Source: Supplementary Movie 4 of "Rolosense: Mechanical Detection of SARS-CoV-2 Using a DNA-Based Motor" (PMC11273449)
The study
The authors build micrometre-sized beads coated with DNA "legs" that can roll on an RNA-coated gold chip when the enzyme RNaseH is added. Beads and chip also carry virus-binding aptamers, and bead motion is tested as a readout for virus particles.

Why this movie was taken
It is part of a test with two bead types in one tube: 5 µm silica beads carrying an influenza A aptamer and 6 µm polystyrene beads carrying a SARS-CoV-2 spike aptamer. The chip carries both aptamers. Here the beads were incubated with both viruses; companion movies show no virus or one virus only. There are no cells. It is a single-panel bright-field time-lapse with RNaseH present, one frame every 5 s; the printed clock runs from 00:00 to 30:00 (min:s). Coloured marks on the beads appear to be particle-tracking overlays; their colour code is not stated, nor is the scale bar length. Bead types are told apart by size and bright-field contrast.

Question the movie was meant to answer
How does each bead type behave over 30 min after incubation with both viruses?

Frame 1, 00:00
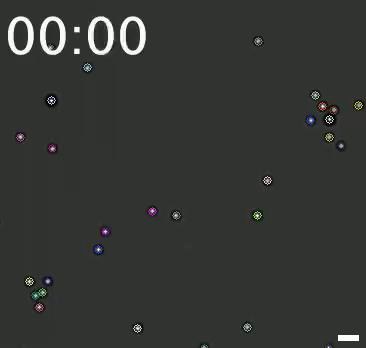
Each bead is a synthetic motor that moves by destroying its own track. Its DNA legs hybridise with RNA on the gold chip, and RNaseH cuts only the RNA strand of those hybrids, freeing the legs to bind fresh RNA beside the spent patch. With many legs engaged at once, thermal motion is biased away from consumed RNA, so the bead should roll as a burnt-bridge ratchet without needing ATP. Intact virions carry many copies of their surface proteins, so one held by a bead's aptamers can also grip matching aptamers on the chip. RNaseH cannot cut that bridge, and if it outlasts the force the motor generates, the bead stalls. The experiment asks whether both bead types stall when each has met its own virus.

At time zero about two dozen beads lie scattered on the chip, many well separated and others in two loose groups, where neighbours might hinder each other. Two beads, one of them inside a group, have a markedly wider, darker rim; these are probably the 6 µm polystyrene beads, which refract light more strongly than silica, though a focus difference could contribute. A single frame cannot separate stalled beads from motors yet to move, nor show which carry virus.

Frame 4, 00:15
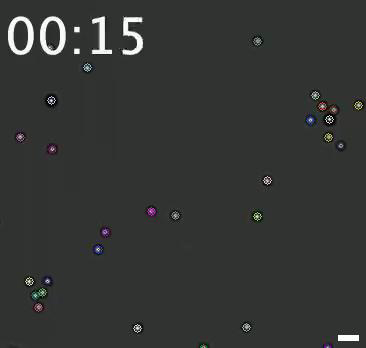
Over these first 15 s no bead rolls a clear distance, and both wide-rimmed beads, the probable polystyrene ones, hold their places. A few smaller beads may have crept by about a tenth of their diameter. Because they shift in different directions while their neighbours stay put, stage drift is an unlikely cause, but steps this small sit close to the tracking limit.

That pattern fits beads held by many contacts at once, but it does not say which contacts. Virus bridges would anchor a bead, yet so would a dense set of DNA-RNA duplexes that RNaseH has only begun to clear. Published motors of this kind typically roll around a micrometre or so per minute, so even a working one would advance only a fraction of its diameter in this time. Early stillness is therefore not yet evidence of stalling. The test is whether the slight shifts add up to net travel or the beads merely jiggle on a tether.

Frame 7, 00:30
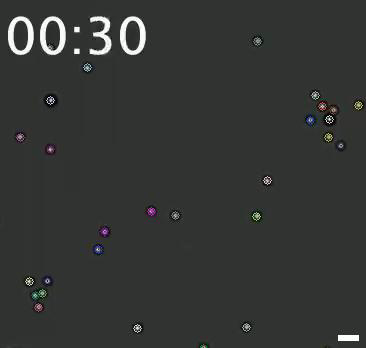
One small bead, probably silica, now shows that its contacts with the chip can loosen. The bead below the isolated wide-rimmed one has shifted sideways by about a fifth of its diameter, roughly a micrometre if it is a 5 µm bead, while nearby beads hold still. Its path wavers, and most of the net shift comes in the last 5 s, as expected if RNaseH lets a bead fluctuate until its legs catch fresh RNA. A bead swinging on a few remaining tethers, including virus bridges, could look the same, so this is not yet proof of rolling.

A second small bead, at the field edge, has almost left view, probably by moving outward, since another edge bead stays put. The isolated wide-rimmed bead may have crept less than a tenth of its diameter; the other stays in its group. Most beads remain firmly held, but virus anchoring and slow track clearance still cannot be separated.

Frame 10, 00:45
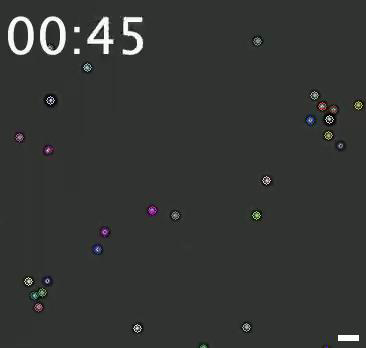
The most mobile small bead, still probably silica, keeps shifting, so RNaseH has probably cleared enough of its duplexes for it to work loose repeatedly. The bead below the isolated wide-rimmed one moves sideways by another fifth or so of its diameter, mostly in the first 10 s, then pauses; its trace now trails to one side. Intermittent advance suits legs that release and re-catch RNA, but the distance is still short enough for a loose tether. A second small bead, in the group containing the other wide-rimmed bead, is nudged toward it by about a tenth of a diameter, but only in the last 5 s, so this could be jitter rather than creep. The whole field has begun to slide sideways by less than a tenth of a diameter, far too little to explain the mobile bead's shift.

Both probable polystyrene beads end where they began, so their slight earlier creep was probably jitter. A bead rim is again visible at the field edge, so the bead there wobbles in and out of view and has not left. Polystyrene anchoring by virus remains possible, but two beads over 45 s cannot show it.

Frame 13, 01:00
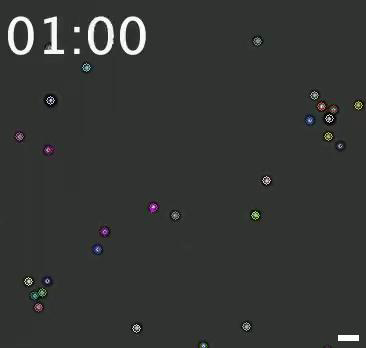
A second small bead, probably silica, now works loose: the one in mid-field beside a stationary neighbour shifts by about a third of its diameter, roughly 1.5 µm if it is a 5 µm bead. Most of this comes in the last 10 s, in successive steps the same way, which suits legs being freed by RNaseH and catching fresh RNA ahead better than random jitter does. A long, slack tether could still allow it.

The earlier most mobile bead, below the isolated wide-rimmed one, has meanwhile paused. It may have met a patch with more duplexes, reached the end of a tether, or engaged a virus bridge; a 15 s pause cannot tell these apart. One bead at the field edge also edges inward slightly.

Both probable polystyrene beads hold to within jitter, and most silica beads barely move. Release therefore seems to happen bead by bead, so differences in local contacts probably matter more than any shared delay in enzyme action.

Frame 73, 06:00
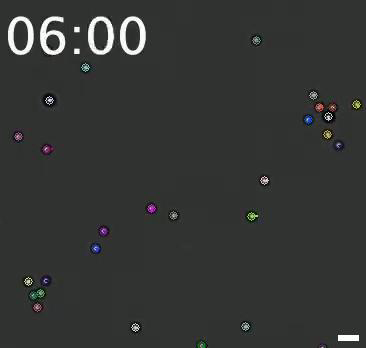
Most beads, of both probable types, now look durably held on the chip rather than slow to start. No fully visible bead has netted even half a bead diameter since the start, whereas in the companion movie that I take as the no-virus control nearly a third of beads have done so by this time. Even there few net a whole diameter, because such motors wander. Here the whole field has slid by roughly a tenth of a diameter, so that part is stage drift. Beyond it, the clearest mover is a small bead in the right half of mid-field, which advances about a quarter of a diameter, a little over 1 µm, mostly in the first half minute, then parks. A partly visible edge bead has also edged along the border, and a bead partly hidden behind the clock has crept by roughly a fifth of a diameter. None of these shows a clear further advance in the last minute.

The bead that was first to work loose has stayed parked, so its early steps probably ended at a tether's limit or a re-formed contact. The grouped wide-rimmed bead shifts by roughly a seventh of its diameter together with two neighbours, as adhering beads might. RNaseH has had time to clear duplexes, so persistent virus bridges now seem likelier. Failed legs or enzyme on this particular chip could also stall beads.

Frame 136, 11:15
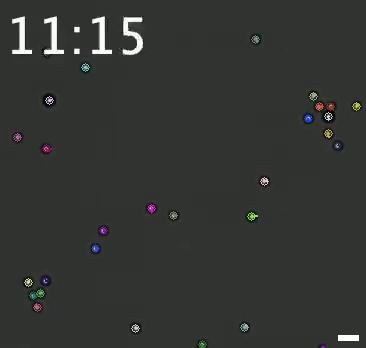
The beads remain stalled on the chip, and their small shifts look confined. In the movie that I take as the no-virus companion, typical beads keep gaining net distance past 6 min, whereas here no bead moves more than about a sixth of a diameter in these five minutes. Those nudges point in different directions, so they are neither stage drift nor sustained rolling. The bead that made the clearest advance earlier, in the right half of mid-field, has gone no further, as expected if it reached the limit of its tether.

No tracked bead has left the chip. If RNaseH is active, legs cut free would let a bead roll or diffuse away, so staying put fits a bond the enzyme cannot cut, probably virus bridges. Inactive enzyme or nonspecific sticking could also hold them.

Both probable polystyrene beads stay fixed while silica neighbours of the grouped one shift slightly around it, which weakens my suggestion that they adhere. Both bead types therefore look stalled, though polystyrene rests on only two beads.

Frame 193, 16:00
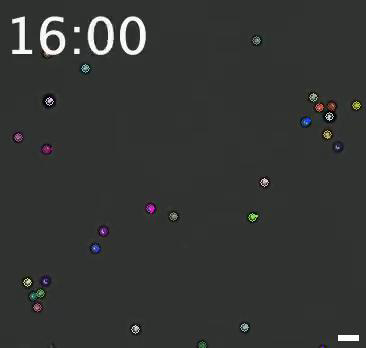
The population stays stalled, but one small bead, probably silica, shows that an anchored bead can still let go briefly. It lies in the group with the second wide-rimmed bead and has moved away from it by about a third of its own diameter, roughly 1.5-2 µm if it is a 5 µm bead. It covered nearly all of that in one burst of about a minute, from 11:25 to 12:20, and then parked. The field drifted by less than a tenth of a diameter, so the shift is the bead's own. RNaseH may have released legs that then caught fresh RNA, which would mean some motor activity persists. The bead could equally have swung on a tether after losing a few contacts.

The bead that made the clearest advance in the first six minutes slips back by about a tenth of a diameter along its trail, which suits confinement better than a ratchet pushing away from spent RNA. Both probable polystyrene beads stay close to drift and jitter. Virus bridges remain the likely anchor, but they may yield or allow some slack. A faint, untracked object at the lower border changes shape as it moves and lacks a bead's round rim, so it is probably loose debris.

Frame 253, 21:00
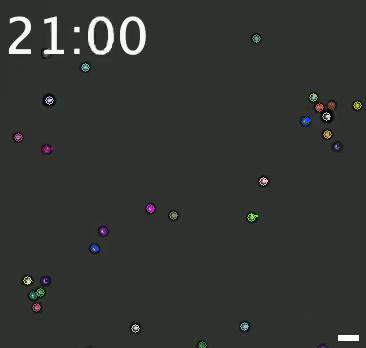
The beads remain anchored, but the grouped wide-rimmed bead, probably polystyrene, now shows that its hold has some slack. It shifts sideways by about a sixth of its diameter, roughly 1 µm if it is a 6 µm bead. Most of this comes in two small steps between 16:30 and 18:30, and its closest neighbours do not follow, so stage drift is not the cause and the bead is not firmly stuck to them. RNaseH may have freed a few legs, letting the bead pivot on the remaining bridges, though a short ratchet step is also possible.

The small bead that broke loose around 12:00 stays parked, so that release did not start sustained rolling. The early mover in mid-field inches outward again by about a tenth of its diameter, after its earlier slip back, as expected of a tethered bead. The isolated wide-rimmed bead stays within drift.

The faint object at the lower border keeps travelling, by three to four bead diameters in these five minutes. It is one object followed continuously, and it tumbles and lacks a round dark rim, so it is probably debris carried over the chip rather than a rolling bead. Its passage against the direction of the field's early slide shows that unattached material can move here while the beads do not.

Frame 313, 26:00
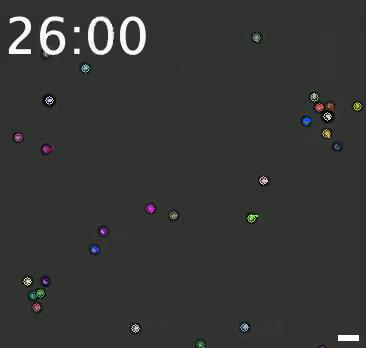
The beads stay anchored, and most of the small movements look increasingly like play on a tether. The small bead that broke loose around 12:00, probably silica, has edged back toward the grouped wide-rimmed bead by roughly a tenth of its diameter, and held that position through the last minute. A motor that had destroyed the RNA behind it should be biased against returning, so a slack bridge fits better than rolling, though this shift is close to the tracking limit.

The largest shift belongs to the isolated small bead near the upper border, which creeps by about a seventh of its diameter, the same way it crept before 12:00. After that long pause, slow yielding of a few bridges or a weak motor could each explain it. The early mover in mid-field only wavers about its old place. Scattered beads shift in opposing directions, so drift does not explain this. Both probable polystyrene beads hold position, and the grouped one has not built on its earlier shift.

The debris-like object at the lower border has moved out of view by about 22:00. Virus bridges remain the likely cause of stalling, but depleted or inactive enzyme could now look similar.

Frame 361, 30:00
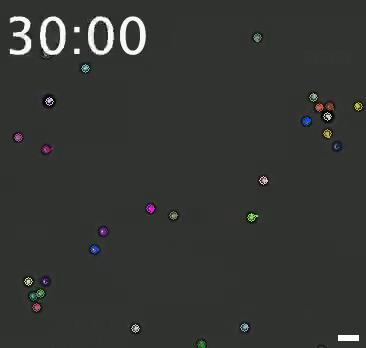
The beads end the movie still anchored, and no fully visible bead of either probable type has netted even half a bead diameter in 30 minutes. Since 26:00, shifts amount to about a tenth of a diameter in differing directions, and the isolated wide-rimmed bead wavers back and forth by less than that, so none of this is clear travel. The small bead that broke loose around 12:00 stays parked, and the mid-field mover keeps its short trail.

Rolling motors of this kind exceed 1 µm per minute (PMC11273450), but they wander, so net travel is less. In the movie that I take as the no-virus companion, about six beads in ten net more than half a diameter in 30 min and about a third more than a whole one, among both pale- and dark-rimmed beads. Against that, stalling throughout this population fits virions bridging bead and chip aptamers more strongly than RNaseH-driven turnover can pull. The support is weaker for polystyrene, with only two probable beads. Failed enzyme or nonspecific sticking on this particular chip would look the same; the single-virus movies test whether each aptamer stalls only its own bead.

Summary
Each bead is a burnt-bridge motor. Its DNA legs bind RNA on the chip, and RNaseH destroys the RNA in those duplexes, so legs should re-bind on unspent RNA nearby and roll the bead. A virion gripped by aptamers on both bead and chip adds a bridge that RNaseH cannot cut.

Here about two dozen beads stayed almost in place for 30 min; the typical net shift was about a tenth of a diameter. A few moved about a third of a diameter and then parked: the bead below the isolated wide-rimmed one by 00:45, two mid-field beads between 00:50 and 01:20, and one grouped bead in a single burst from 11:25 to 12:20. A bead partly hidden behind the clock crept by roughly half to two-thirds of a diameter, faster in the first ten minutes; its early position is poorly seen. None of this is sustained rolling. A faint object that travelled along the lower border from about 08:00 to 22:00 tumbled and had no round rim, so it was probably debris.

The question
Both probable bead types stay largely stalled after incubation with both viruses. The movie answers this clearly for the small, probably silica, beads and only partly for polystyrene. Just two beads have the wide rim, but their contrast stands well apart and matches the darker of two bead classes in the companion that I take as no-virus. One of the two moves about a quarter of its diameter, mostly by 12:00; the other stays within drift.

In that companion both classes roll: about six beads in ten net more than half a diameter in 30 min, against none of the fully visible beads here. In one of the two movies that I take as single-virus, mainly dark-rimmed beads travel; in the other, mainly pale-rimmed ones, though most beads in both stay put. That pattern fits each virus stalling its own bead type, so virus bridges are the likeliest cause here. The movie itself does not show virus or enzyme, the companions' contents are inferred from order and behaviour, and failed enzyme or nonspecific sticking on this chip is not excluded.

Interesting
1. The fully visible beads that shift most all stop after about 1.5-2 µm, if the small beads are 5 µm. A sphere rolling on one short tether can travel only until the tether is taut. For a 5 µm bead and a virion-sized bridge of 0.1-0.2 µm, that allows about 1.4-2 µm from one limit to the other, so the common range may be the reach of a virus bridge. Moderately unsure, since only about six beads contribute. Test: vary bead radius and aptamer spacer; the range should grow with the square root of each.

2. Most single-step releases come in the first 90 s, then beads park. RNaseH may clear duplexes until virus bridges carry the load. Yet beads in the probable no-virus companion also gain about half their 30-min net distance in the first 5 min, so wandering, depletion of nearby RNA or fading enzyme could contribute. Test: add fresh RNaseH late, and image fluorescent RNA beneath the beads.

3. The isolated bead near the upper border creeps the same way in two phases, roughly 06:00-12:00 and 20:00-27:00, by about a third of its diameter in all, unlike the beads that step once and stop. It might carry few, yielding bridges, or be a weak motor. Low confidence, one bead. Test: label virions, count them per bead and compare with its motion.

